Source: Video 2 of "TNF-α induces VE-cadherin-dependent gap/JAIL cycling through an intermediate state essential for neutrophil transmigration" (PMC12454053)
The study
The authors treat confluent monolayers of human umbilical vein endothelial cells (HUVEC) with the inflammatory cytokine TNF-α and study cell shape, actin, the junction protein VE-cadherin, barrier function and the passage of neutrophils through the layer.

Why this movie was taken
It is part of the basic description of the response to TNF-α (50 ng/ml). HUVEC (about 10^5 cells/cm²) express LifeAct-EGFP, which labels actin filaments (shown in grey; brighter means more signal). Spinning disc confocal time-lapse. Four panels side by side, left to right: Control (printed clock 00:00 to 00:30, hh:mm), 0-1 h TNF-α (00:00 to 01:00), 5-6 h TNF-α (05:00 to 06:00) and 11-12 h TNF-α (11:00 to 12:00). Each panel has its own clock; the interval between images is not stated. Playback 15 frames/s. Scale bars 30 µm. No neutrophils are mentioned in the labels.

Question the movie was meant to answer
How do the distribution and dynamics of actin, at cell borders and within cells, compare between the control and the different periods after TNF-α?

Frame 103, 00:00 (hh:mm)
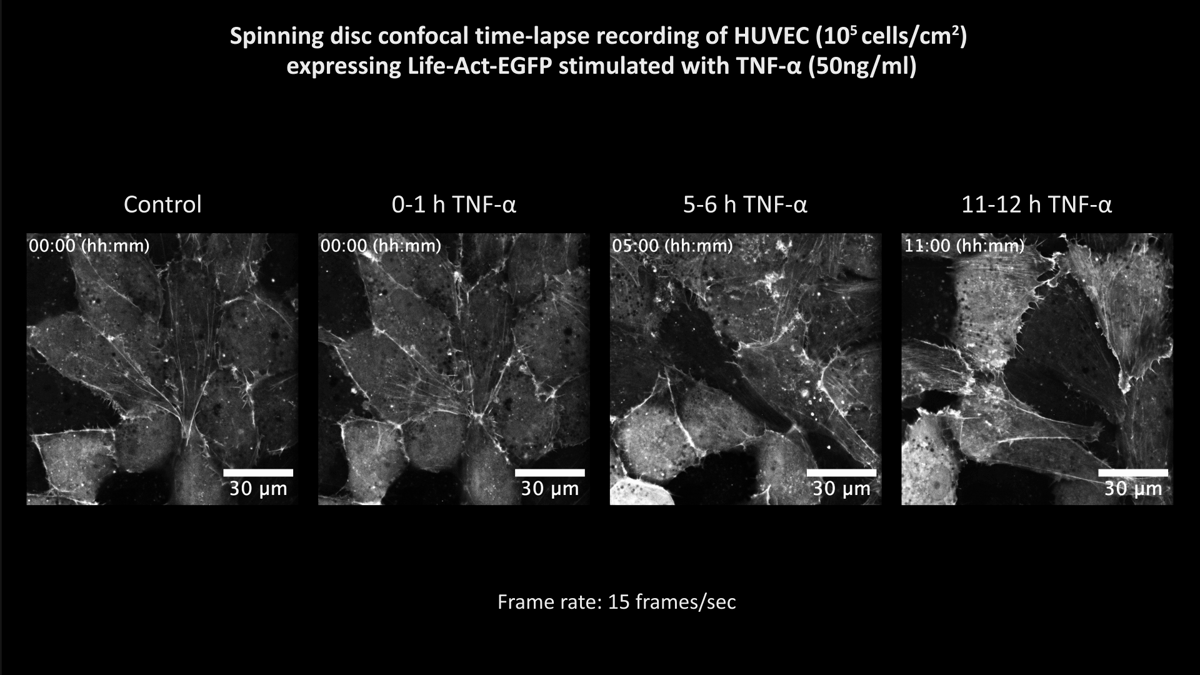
Endothelial cells form a thin barrier whose integrity depends on actin. Junctional filaments, coupled through catenins to VE-cadherin, hold neighbours together; myosin-bearing stress fibres pull on those contacts; and Arp2/3-driven protrusions can reseal them. TNF-α signals through its receptor to NF-κB and Rho-family GTPases. Because much of its effect requires new gene expression, known responses develop over hours, so the panels ask when border and internal actin change.

In the control, broad, polygonal cells carry thin, partly interrupted LifeAct lines at their borders and fine internal fibres, some converging where several cells meet. The 0 h panel appears to show these same cells, with nearly the same shapes and actin, making it a matched starting point. By 5 h some cells are elongated, with straight actin bundles along their sides. At 11 h several are tapered, with parallel fibres, and their borders bear spikes and scalloped, actin-rich edges. These could be retraction fibres under tension or new protrusions; only motion can tell.

Dark areas cannot be read as gaps: the large one at 11 h contains faint filaments, so it is a weakly expressing cell, probably still covering the substrate. LifeAct brightness between cells likewise partly reflects expression level.

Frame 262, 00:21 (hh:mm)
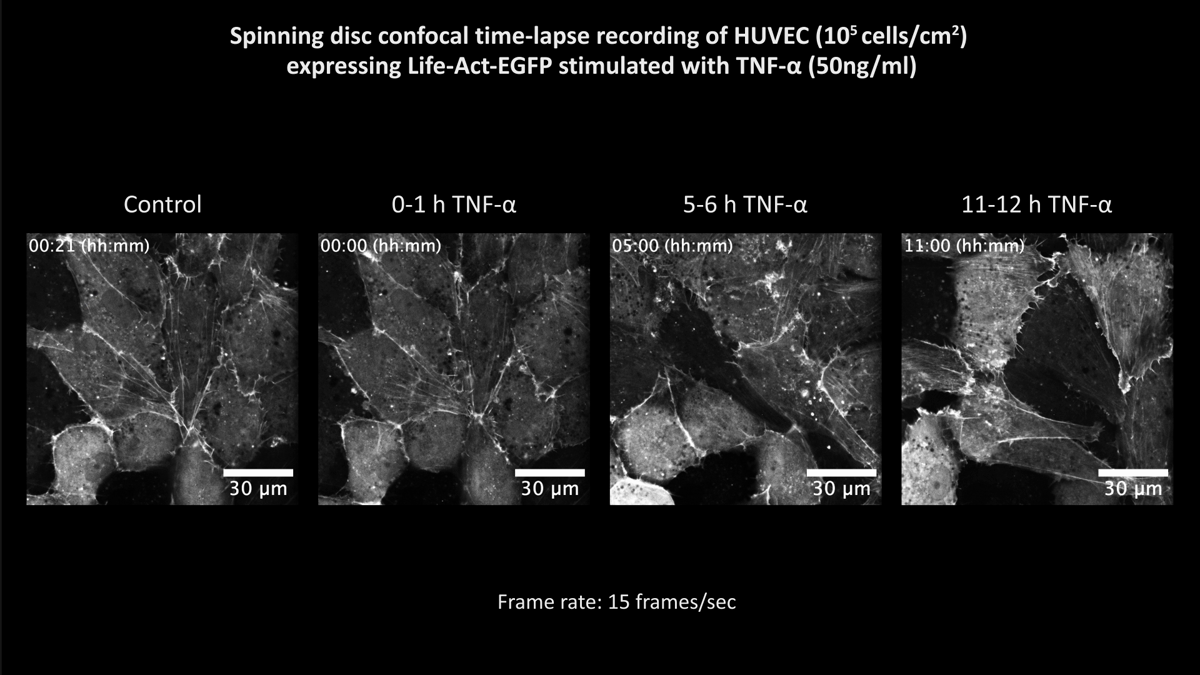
Unstimulated endothelial cells keep remodelling their borders while the layer as a whole stays in place. In the control, small actin-rich bulges sit on otherwise linear borders around 00:18. These are probably junction-associated intermittent lamellipodia: in other HUVEC work, Arp2/3-driven protrusions push briefly under a neighbour where VE-cadherin is sparse and seed new adhesion. LifeAct alone cannot show the VE-cadherin step.

Larger rearrangements accompany them. One bright angular cell withdraws its outer corner by roughly 10 µm and rounds up, while an actin arc strengthens along the border just above its rounded neighbour, then partly fades by 00:21. A spiky edge also appears above the central cell. Fine fibres still converge on the shared vertex, suggesting tension there is maintained.

The control now resembles the 0 h panel even more closely, so TNF-α was probably added to this same field afterwards. The treated panels have not started, so their dynamics cannot yet be compared.

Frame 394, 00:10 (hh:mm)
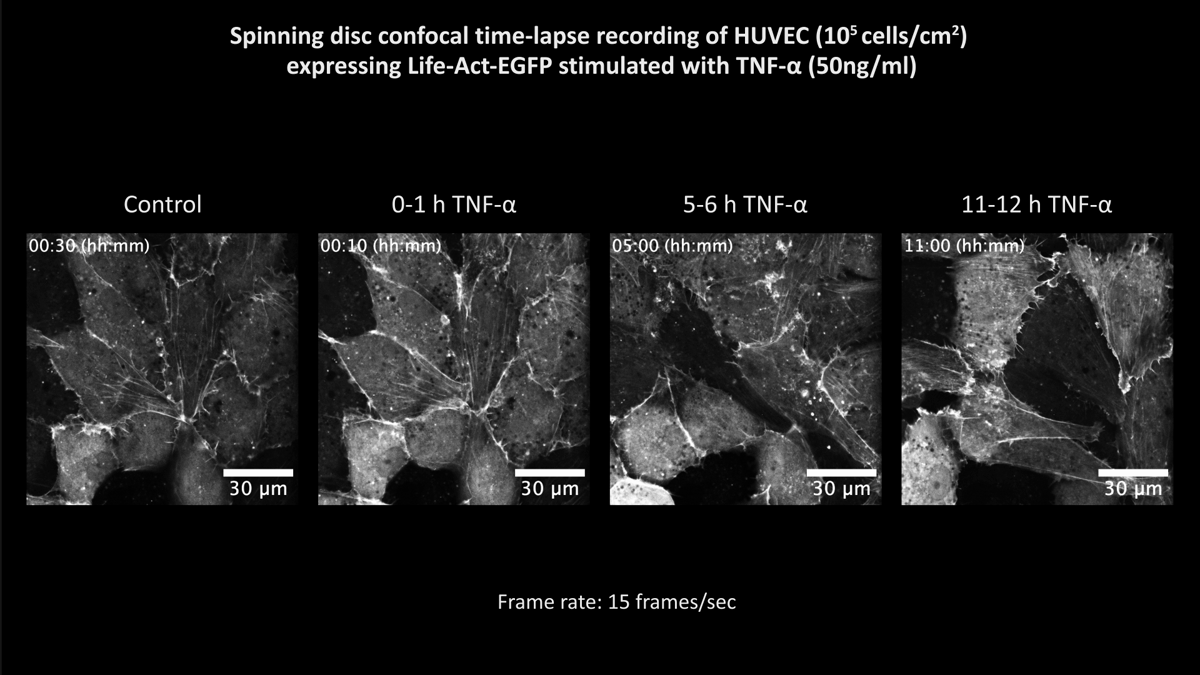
Within about ten minutes of TNF-α, the endothelial cells gather border actin into smoother, more continuous cables. The border between the two large neighbours was thin and beaded at 00:00 and is now a nearly unbroken curved bundle, about 65% stronger against its surroundings. The arc over the rounded cell gains about half, and fibres still fan into the shared vertex. The cells largely keep their outlines and neighbours, with no obvious new gaps.

This is probably too early for NF-κB-driven protein synthesis, so existing filaments and junction proteins are probably being rearranged. Two opposite causes fit: more RhoA/ROCK-myosin pull, or less. HUVEC exposed to flow draw junctional actin and VE-cadherin into straight lines by about 20 min while myosin light chain is dephosphorylated (PMC13137838). LifeAct cannot show tension, and a response to adding medium is possible. Cell bodies also brighten by roughly 30-40%, so focus or exposure explains part of the gain, but the borders gain more and become smoother.

The control finished at 00:30 with its fanned fibres and polygonal layout intact. Its bright cell regained an angular outline as actin gathered along its upper border, but the outer corner stayed about 9 µm inside its starting position, so the retraction persisted.

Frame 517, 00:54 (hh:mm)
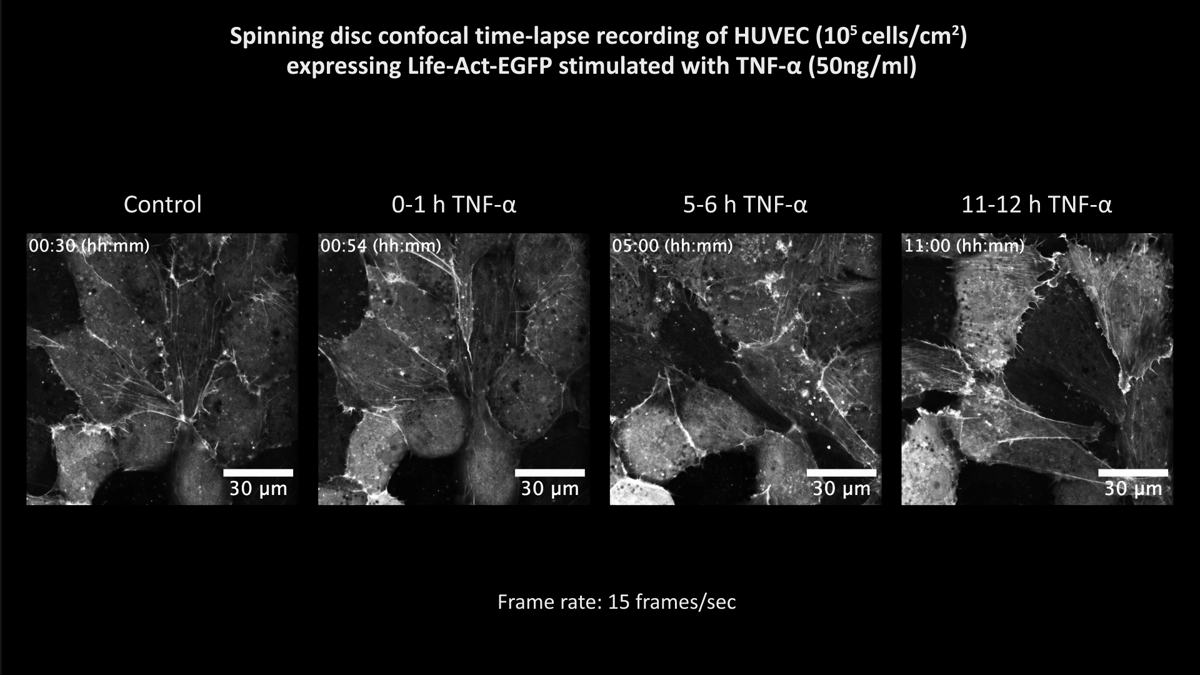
The endothelial cells pass through a short-lived phase of junctional actin reinforcement, then dismantle it border by border. By 00:22 to 00:25, the large left-hand cell and its lower neighbours have drawn their border filaments into straight, continuous cables, which the authors mark with arrows. The border between the two large cells is then more than twice as strong as at 00:00. The lower cables give way first, breaking up between 00:30 and 00:34; the upper one persists until about 00:41, then falls back to near its starting strength by 00:54.

As the lower border loosens, the large cell's pointed tip draws back from the shared vertex and becomes blunt, the fanned fibres thin, and two neighbours adopt rounder outlines. Layered bundles remain along the bright cell's top and the upper central border, so loss is local; a small focus shift could exaggerate it.

In dermal microvascular endothelium, resistance rises about 5% over the first 40 min of TNF before it falls (PMC4376850), so the cables may mark brief junction tightening. In HUVEC under flow, a similar junctional-actin phase ends as myosin light chain is phosphorylated again (PMC13137838), so returning contraction could be what pulls the tip away here. That is a guess. The dark strips there may be thin or weakly labelled cells, so LifeAct cannot show whether the barrier opened.

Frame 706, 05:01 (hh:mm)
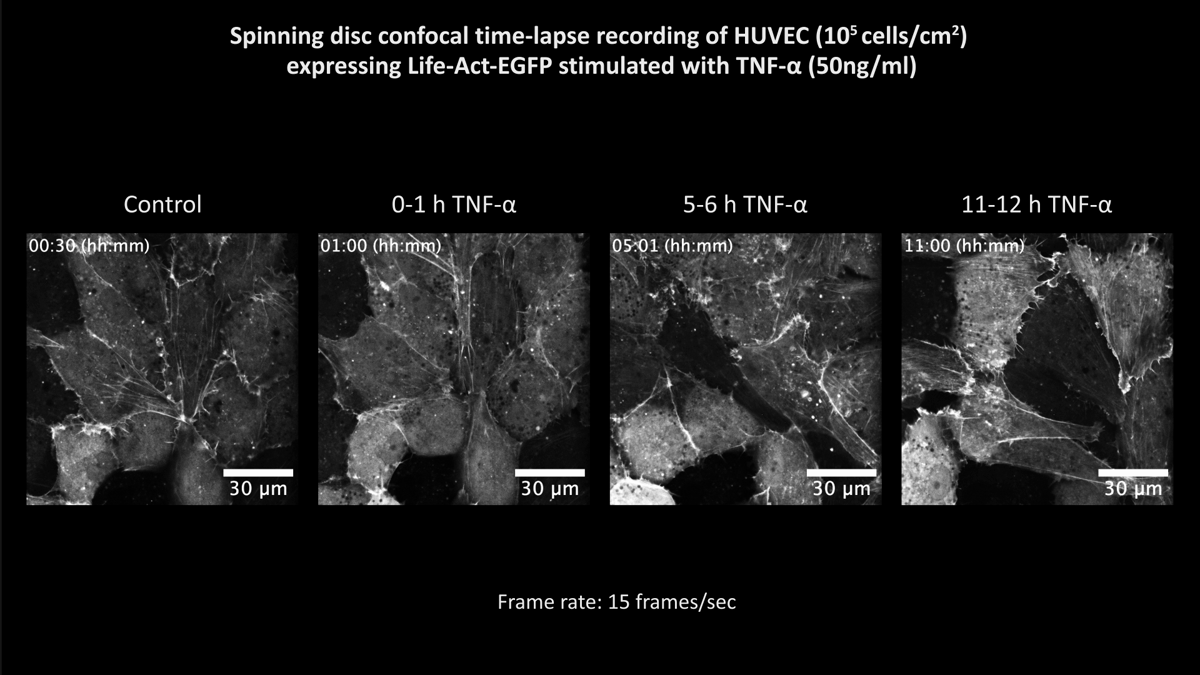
The endothelial cells rearrange their remaining border actin at the end of the first hour without restoring the earlier cables. Between 00:54 and 01:00, filaments above the rounded cell spread from a thin straight line into a layered arc, while the long upper border of the large cell stays as weak as before. A small actin-rich ruffle appears on that cell's blunted tip and reaches back toward the shared vertex. The cell below the vertex broadens its narrow neck into a tapered tip carrying lengthwise fibres, probably re-establishing a hold there by protrusion and new adhesion, although LifeAct cannot confirm junctions. Meanwhile the long bundle on the upper central border thins and splays into fine strands near its lower end, as if its anchorage were being redistributed. Border actin is therefore turning over locally rather than simply being lost.

The 5 h sequence has only just begun. Its elongated cells and straight side bundles are unchanged after about a minute, but a scalloped, actin-rich edge brightens on the large cell beside the dark elongated one. This is possibly an Arp2/3-driven ruffle; whether it advances or retracts is not yet clear.

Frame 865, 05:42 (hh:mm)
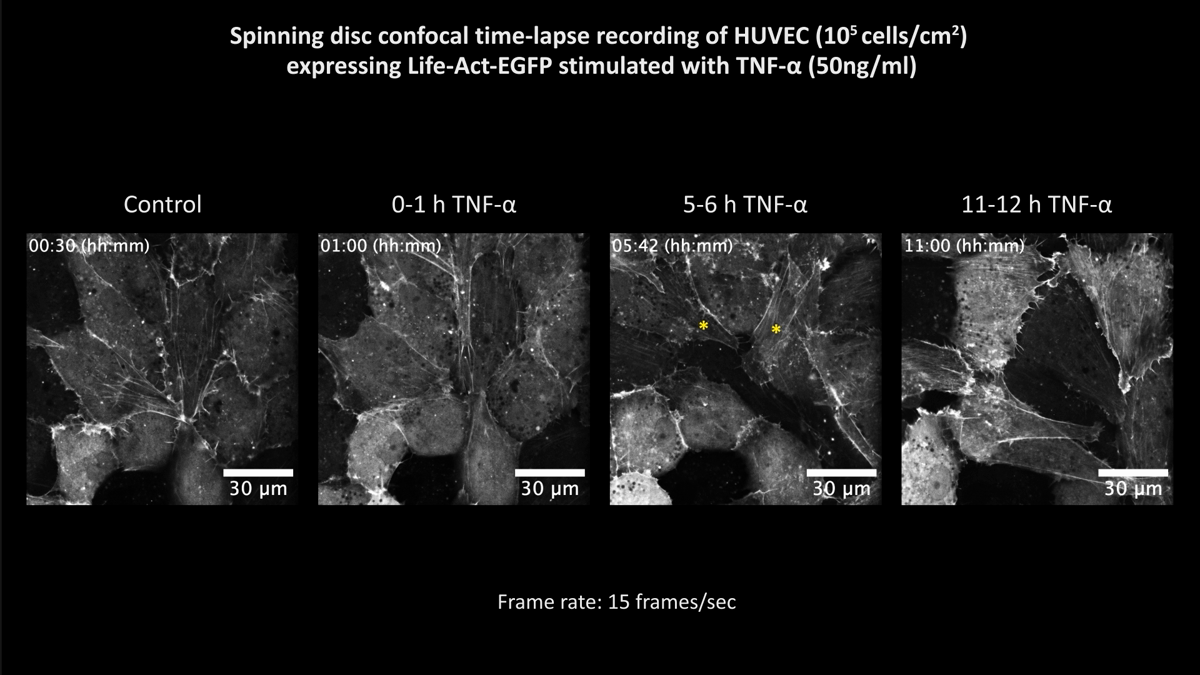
Five hours into TNF-α, the endothelial cells appear to exchange positions and neighbours, beyond remodelling the actin at their borders. By 05:13 the scalloped edge I questioned has given way to curved bundles. Bright actin clusters, marked by the authors' arrows, flare above it and beside the dark cell; similar ones were already flickering there at 05:00 and lasted only a few minutes each. These are probably Arp2/3-driven ruffles or protrusions passing over or under neighbours; LifeAct cannot tell which.

By 05:26 a smooth arc bounds a rounded cell lying between the two cells marked by asterisks. By 05:42 that arc has become a narrow V: the marked cells converge beneath the rounded cell, the distance between their marks falling from about 55 to 32 µm, and the right-hand one fills with parallel fibres aimed at the meeting point. Protrusion followed by actomyosin pulling probably drives this exchange, with adhesions remade as contacts shift. A small dark space remains where they meet, so a new junction is unproven. The lower cells largely keep their arrangement, so the rearrangement is local.

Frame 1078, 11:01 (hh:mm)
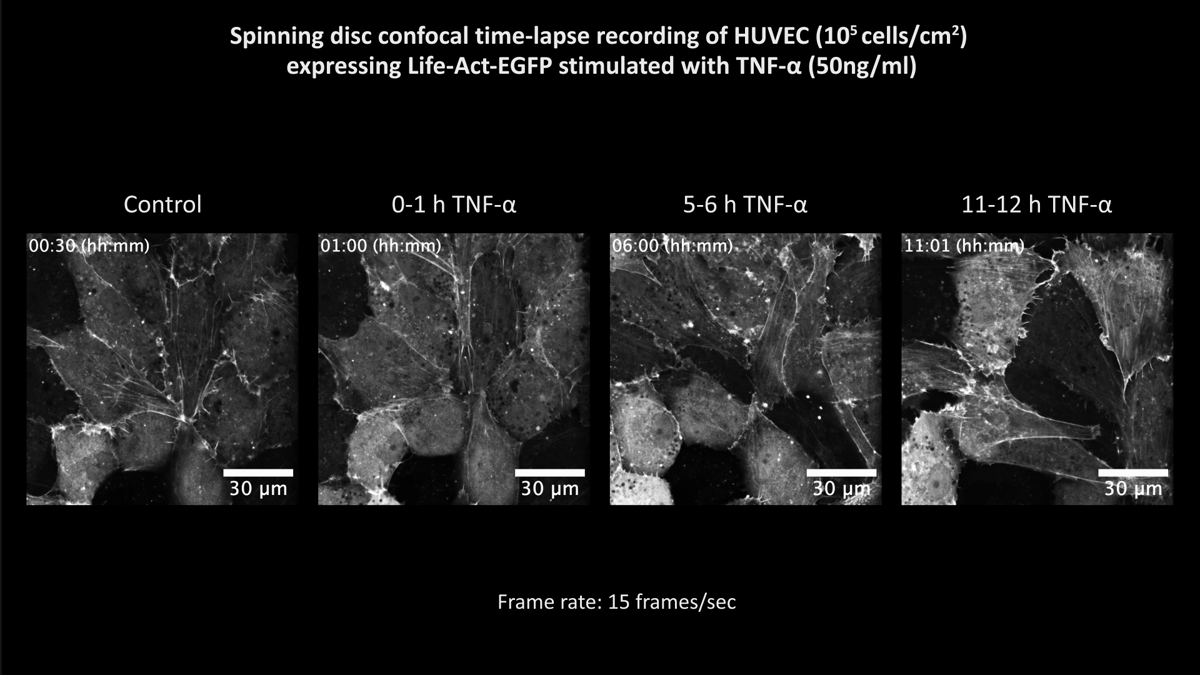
By the end of the sixth hour, one endothelial cell has pushed through the layer to reach new neighbours, which strengthens the neighbour-exchange reading. Between 05:42 and 05:56, the right-hand marked cell extends its front roughly 10–15 µm across the dark elongated cell, with a ragged, actin-rich tip. By 06:00 it borders the rounded lower cells. The small dark space beside the left-hand marked cell narrows as their edges meet.

Parallel fibres fill the advancing cell along its direction of travel, and the authors' arrows at 05:44 point to similar internal bundles elsewhere. Arp2/3-driven protrusion probably advances the front while contractile stress fibres pull the body after it. A continuous actin line forms along its right flank, perhaps a remade junction, while the cable between two lower rounded cells becomes thinner and beaded. The dark cell is crossed rather than clearly displaced, so overlap is likely.

The 11 h sequence has only just started, too briefly to tell its spikes' direction of movement.

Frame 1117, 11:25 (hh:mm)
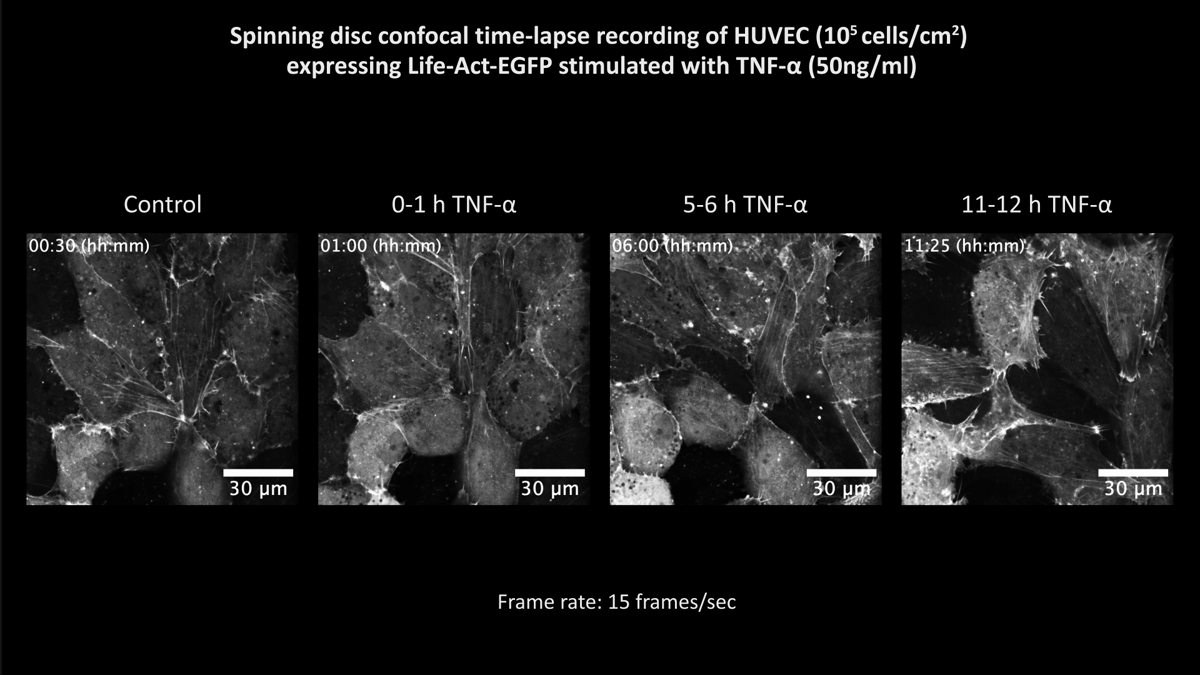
Eleven hours into TNF-α, the endothelial cells pull strongly on a few narrow contacts while their edges keep probing, so both of my earlier explanations for the spikes seem to apply. The actin bridge joining the two bright upper cells frays from about 11:07 and has parted into spikes by about 11:14, probably retraction fibres, although a thin strand reaches across again by 11:25. The tapered right-hand cell alternates between spiky and ruffled tips about every five minutes with little net advance, more like renewed Arp2/3-driven protrusion.

Below, ruffling edges of the striated and bright lower cells meet, and the black opening between them disappears by about 11:07, as if resealed. A small oval window at the meeting point also closes by about 11:14. From 11:09 to 11:18, actin concentrates where the upper, striated and lower cells meet. The lower cell then draws in its sides and becomes a three-armed star by 11:25, still tethered to its neighbours, while fibres gather along the upper cell's right side. Myosin contraction between fixed adhesions would probably produce these concave edges.

The lens-shaped dark space beside the meeting point is probably not a gap: it carries about three times the signal of the earlier black opening, so a weakly labelled cell probably covers it.

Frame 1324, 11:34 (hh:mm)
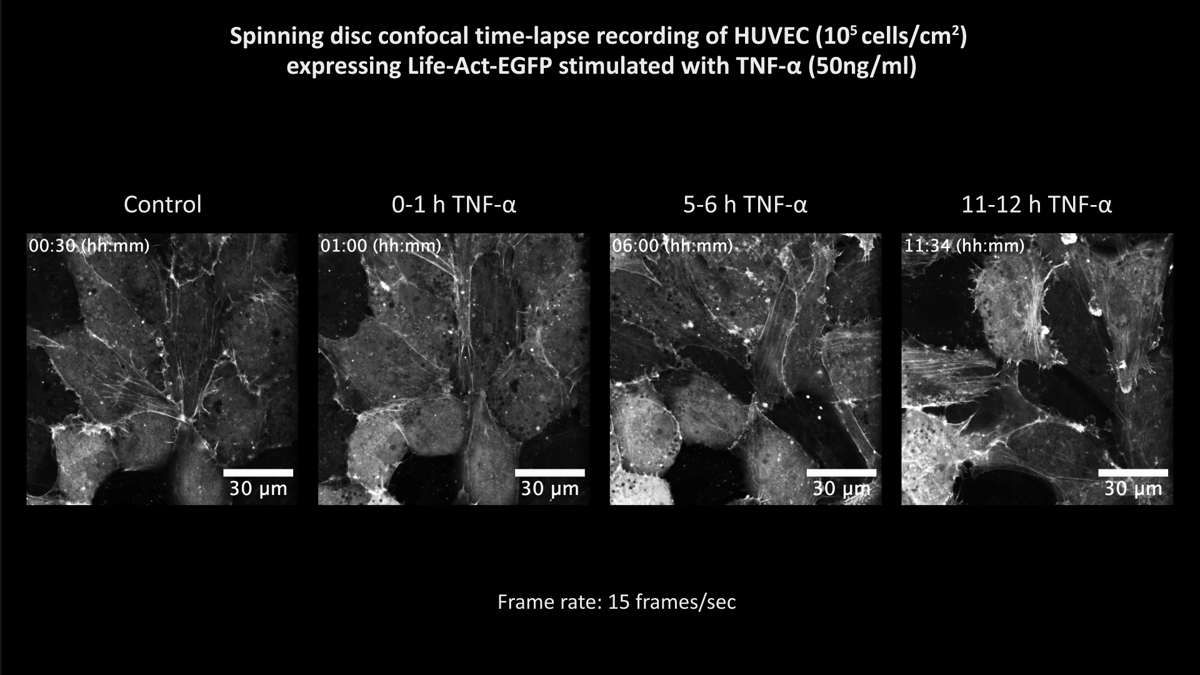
The endothelial cells show two actin programmes side by side: brief protrusive ruffles at free edges and lasting contractile bundles inside. By 11:33 the tapered cell has opened its tip into a broad, scalloped, actin-rich fringe (authors' arrows). By 11:34 the side lobes are gone, leaving a narrow, actin-capped tip with only slight advance, while a compact cluster grows higher on its flank. Such a burst, probably Arp2/3-driven, seems to fail to gain stable adhesion.

Parallel fibres persist in several cells (authors' arrowheads), including the dim central one, supporting its reading as a weakly labelled cell rather than a gap. Fibres thicken along the upper cell's right side as a spiky margin spreads there, suggesting new anchorage against which myosin can pull. At its upper corner, actin clusters refill the space where the bridge had parted, and by 11:33 a taut bundle spans from the upper cell toward the tapered one, so their contact appears to be partly remade.

At the meeting point, actin dims and only short spikes span the upper and star-shaped cells. The star's arms soften, so its contraction was partly transient, perhaps because that tether weakened. Whether VE-cadherin contact survives is unknown.

